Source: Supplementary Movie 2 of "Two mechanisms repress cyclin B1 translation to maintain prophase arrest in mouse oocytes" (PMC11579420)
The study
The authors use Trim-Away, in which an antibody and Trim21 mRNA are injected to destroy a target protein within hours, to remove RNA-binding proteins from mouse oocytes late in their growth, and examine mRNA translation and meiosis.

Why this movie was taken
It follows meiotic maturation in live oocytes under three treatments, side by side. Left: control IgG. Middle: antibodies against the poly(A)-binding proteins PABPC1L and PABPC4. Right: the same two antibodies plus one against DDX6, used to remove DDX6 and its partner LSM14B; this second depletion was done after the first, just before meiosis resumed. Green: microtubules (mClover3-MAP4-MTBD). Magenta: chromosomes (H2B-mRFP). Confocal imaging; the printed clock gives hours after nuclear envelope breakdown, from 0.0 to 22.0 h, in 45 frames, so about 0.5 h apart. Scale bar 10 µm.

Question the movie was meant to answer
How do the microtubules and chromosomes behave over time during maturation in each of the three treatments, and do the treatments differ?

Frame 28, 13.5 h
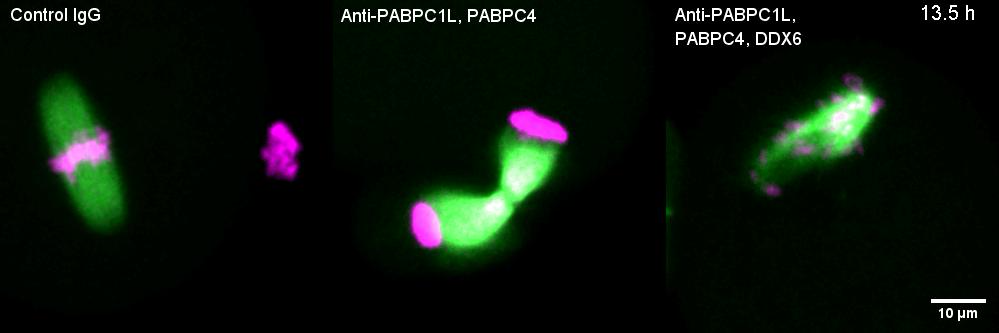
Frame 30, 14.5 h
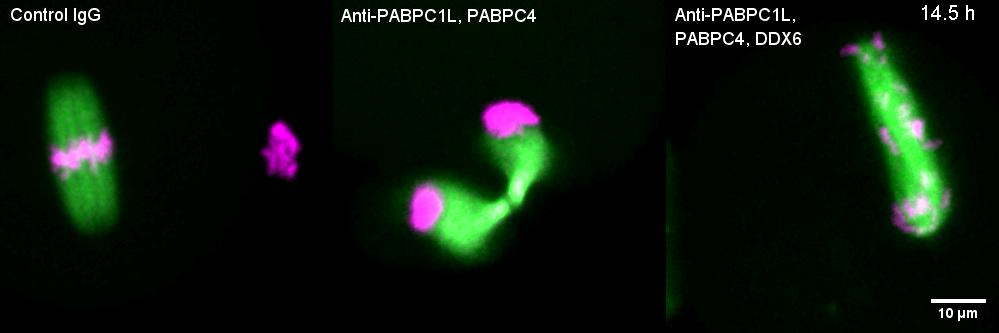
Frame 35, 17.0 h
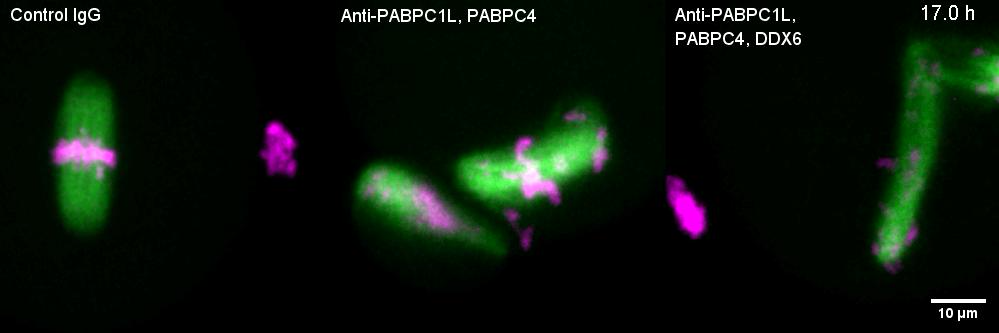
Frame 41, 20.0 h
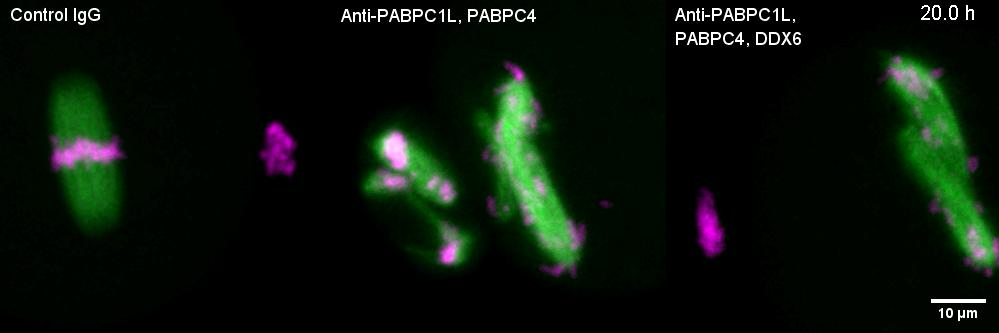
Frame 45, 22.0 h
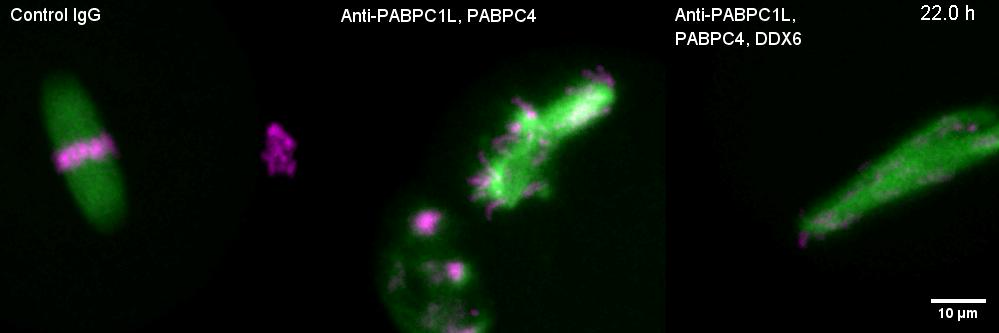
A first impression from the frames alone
The overlong meiosis II spindle looks like two segments joined at a flexible hinge, possibly two half-spindles sliding apart or two joined arrays. Seen: at 16.5 h a broad lower lobe overlaps a thinner upper lobe. At 17.0 h two straight segments meet at a sharp kink. At 17.5 h a long strand runs beside an upper piece that has its own tapered free end. At 18.0 h the structure is about 60 µm long and thin, with a narrow waist. At 18.5 h it is a wedge plus a thin arm, and at 19.0 h two arms are joined at one end like a V. The notes read this as extra poles. A single jointed structure whose two stiff parts overlap, extend and fold would also explain the whole sequence. Inference: antiparallel sliding may be outrunning crosslinking at the overlap, or two separately nucleated arrays may have joined end to side. Known: kinesin-5 sliding is normally balanced by crosslinkers and pole-focusing motors. Spindle rotation and one cell limit confidence.

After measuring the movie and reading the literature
Overlong egg spindle bends and partly splits
In the one filmed mouse egg that lost its poly(A)-binding proteins and DDX6, the second meiotic spindle grew to about twice the control length, then bent and partly split into bundles lying side by side, but the flattened movie cannot show whether two half-spindles were sliding apart.

What is missing comes first. Sliding half-spindles, a third pole and a frayed bundle could be told apart by a 3D stack, pole markers and microtubule polarity. None is in the movie, so the mechanism stays untested. Everything below concerns one triple-antibody egg.

After the first polar body forms, a mouse egg normally builds a short barrel spindle and waits. The control does so (27.6-32.0 µm), as do both Movie 1 eggs, including one without DDX6 (medians 27.1 and 29.5 µm).

The triple-antibody egg first makes a straight rod, growing from 34 µm at 13.0 h to 47 µm at 15.0 h. It bends at 15.5 h. From 16.5 h a thin strand lies beside a broad lobe; at 17.0 h there is a kink; at 17.5 h a long strand runs beside a piece with its own free end; then come a waist, a wedge with an arm, and a V. At 17.5 and 18.0 h the contour is 59-65 µm at every threshold. The first reader's description holds.

Splitting was tested against controls. Shallow ridges mean little, since controls have them. Deep separation, beyond the 23% maximum of 59 comparison frames, occurs in 4 of 6 frames of the window and in 5 of 12 frames of the PABPC-only egg. It also occurs once at 14.0 h, before the bend, so loose strands may precede the hinge.

The sliding idea is weakly supported. It predicts two chromatin-rich outer ends and a bare inner end; that full pattern appears in 2 of 7 frames, and in 0 of 4 frames of the PABPC-only egg. Length does not rise as overlap shrinks (60, 60, 40 µm). The images are z-projections and the egg turns, its polar-body chromatin shifting up to 15 µm between frames. A three-pole spindle seen at changing tilt remains possible.

My best reading (about 55%) is over-elongation with weak lateral cohesion, then bending and fraying inside an egg the spindle nearly spans. Its milder presence in the PABPC-only egg and absence from the DDX6-only egg suggest PABPC loss as the cause, but that is inferred from one egg per condition.

The paper prints this egg at 18.5 h and scores MII assembly defects in about 100% of 39 and 37 eggs, without length, time course or mechanism in what I read. The nearest opened work is ZYG-8 loss in worm oocytes, with long, bent, weakened spindles; HSET excess and truncated TPX2 lengthen mouse spindles. What remains new is one live mouse meiosis II example, a new case of a known kind.

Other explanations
1. Antiparallel half-spindles sliding out of register (about 12%). For: two overlapping pieces at 17.5 h; full two-rich-ends-plus-bare-inner-end pattern in 2 of 7 frames. Against: absent in 5 of 7 and in 0 of 4 frames of the PABPC-only egg; length does not rise as overlap shrinks; V-shaped at 19.0 h and compact by 19.5-20.0 h. Deciding test (polarity, overlap proteins) cannot be run.
2. Stable three-pole spindle seen at different tilts (about 25%). For: three ends in most frames at 16.5-20.0 h and in the PABPC-only egg. Against: third end usually chromatin-poor and changing in position and shape; a rod comes first. Chromatin is not a pole marker. Deciding test (3D stack, pole stain) cannot be run.
3. Two separately nucleated arrays joined end to side (about 5%). Against: one spindle body is followed from 12.5 to 15.0 h. The two strands at 14.0 h keep it from being excluded.
4. Projection, registration or crop artefact on a normal spindle (under 3%). Rotation shortens an image but cannot make 60 µm from 28 µm; three comparison eggs handled alike never exceed a 23% dip.
5. Buckling of an overlong rod against the cortex: likely contributes to the bends at 15.5 and 17.0 h, but does not explain parallel bundles or a free end.

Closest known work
Nearest: PMC10690225 (opened). ZYG-8 loss in C. elegans oocytes gives over-elongated, bent acentrosomal spindles that lose mid-spindle integrity and can have extra poles, attributed to excess outward force. Same shape sequence; differs in organism, protein, division and scale. Left as new: a live example in mouse meiosis II after loss of poly(A)-binding proteins, with length and splitting over time, in one egg.
PMC5797964 (opened): HSET overexpression in mouse gives MI spindles of mean 36, up to 54 µm, dependent on sliding, chromosomes scattered pole to pole. Differs: MI, transient, no hinge in passages read.
PMC2556383 (opened): YFP-TPX2ΔN in TPX2-depleted mouse oocytes gives 36 µm spindles (MII controls 23), poor poles, transient tri-/multipolar forms. TPX2 depletion alone gives small MII spindles, the opposite.
PMC8963883 (opened): dynein loss splays worm oocyte poles.
PMC7253481 (opened): upregulated factors including PRC1 support mouse MII bipolarization; not tested here.
PMC10245037 (opened): PABPC1L variants impair maturation and translation; no such MII spindle in passages read.
PMC9757581, PMC12311101: abstracts only.

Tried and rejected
Skeleton end counts: 2-4, sensitive to crop and burned-in text; not used. Thresholded chromatin-cap score replaced by a threshold-free share with jitter; that weakened the 'two rich ends' clue to 2 of 7 frames, and it fails in the PABPC-only egg (0 of 4). Weak transverse ridges, first cited alone, also occur in controls (10 of 42 control frames), so only dips above 23% are counted. Egg-circle fits ranged from 36 to 83 µm because of cropping; rough size only. One profile (14.5 h) missed the spindle. Overlap against length could not test sliding because tilt changes. Integrated green was not used as mass because the projection type is unknown.

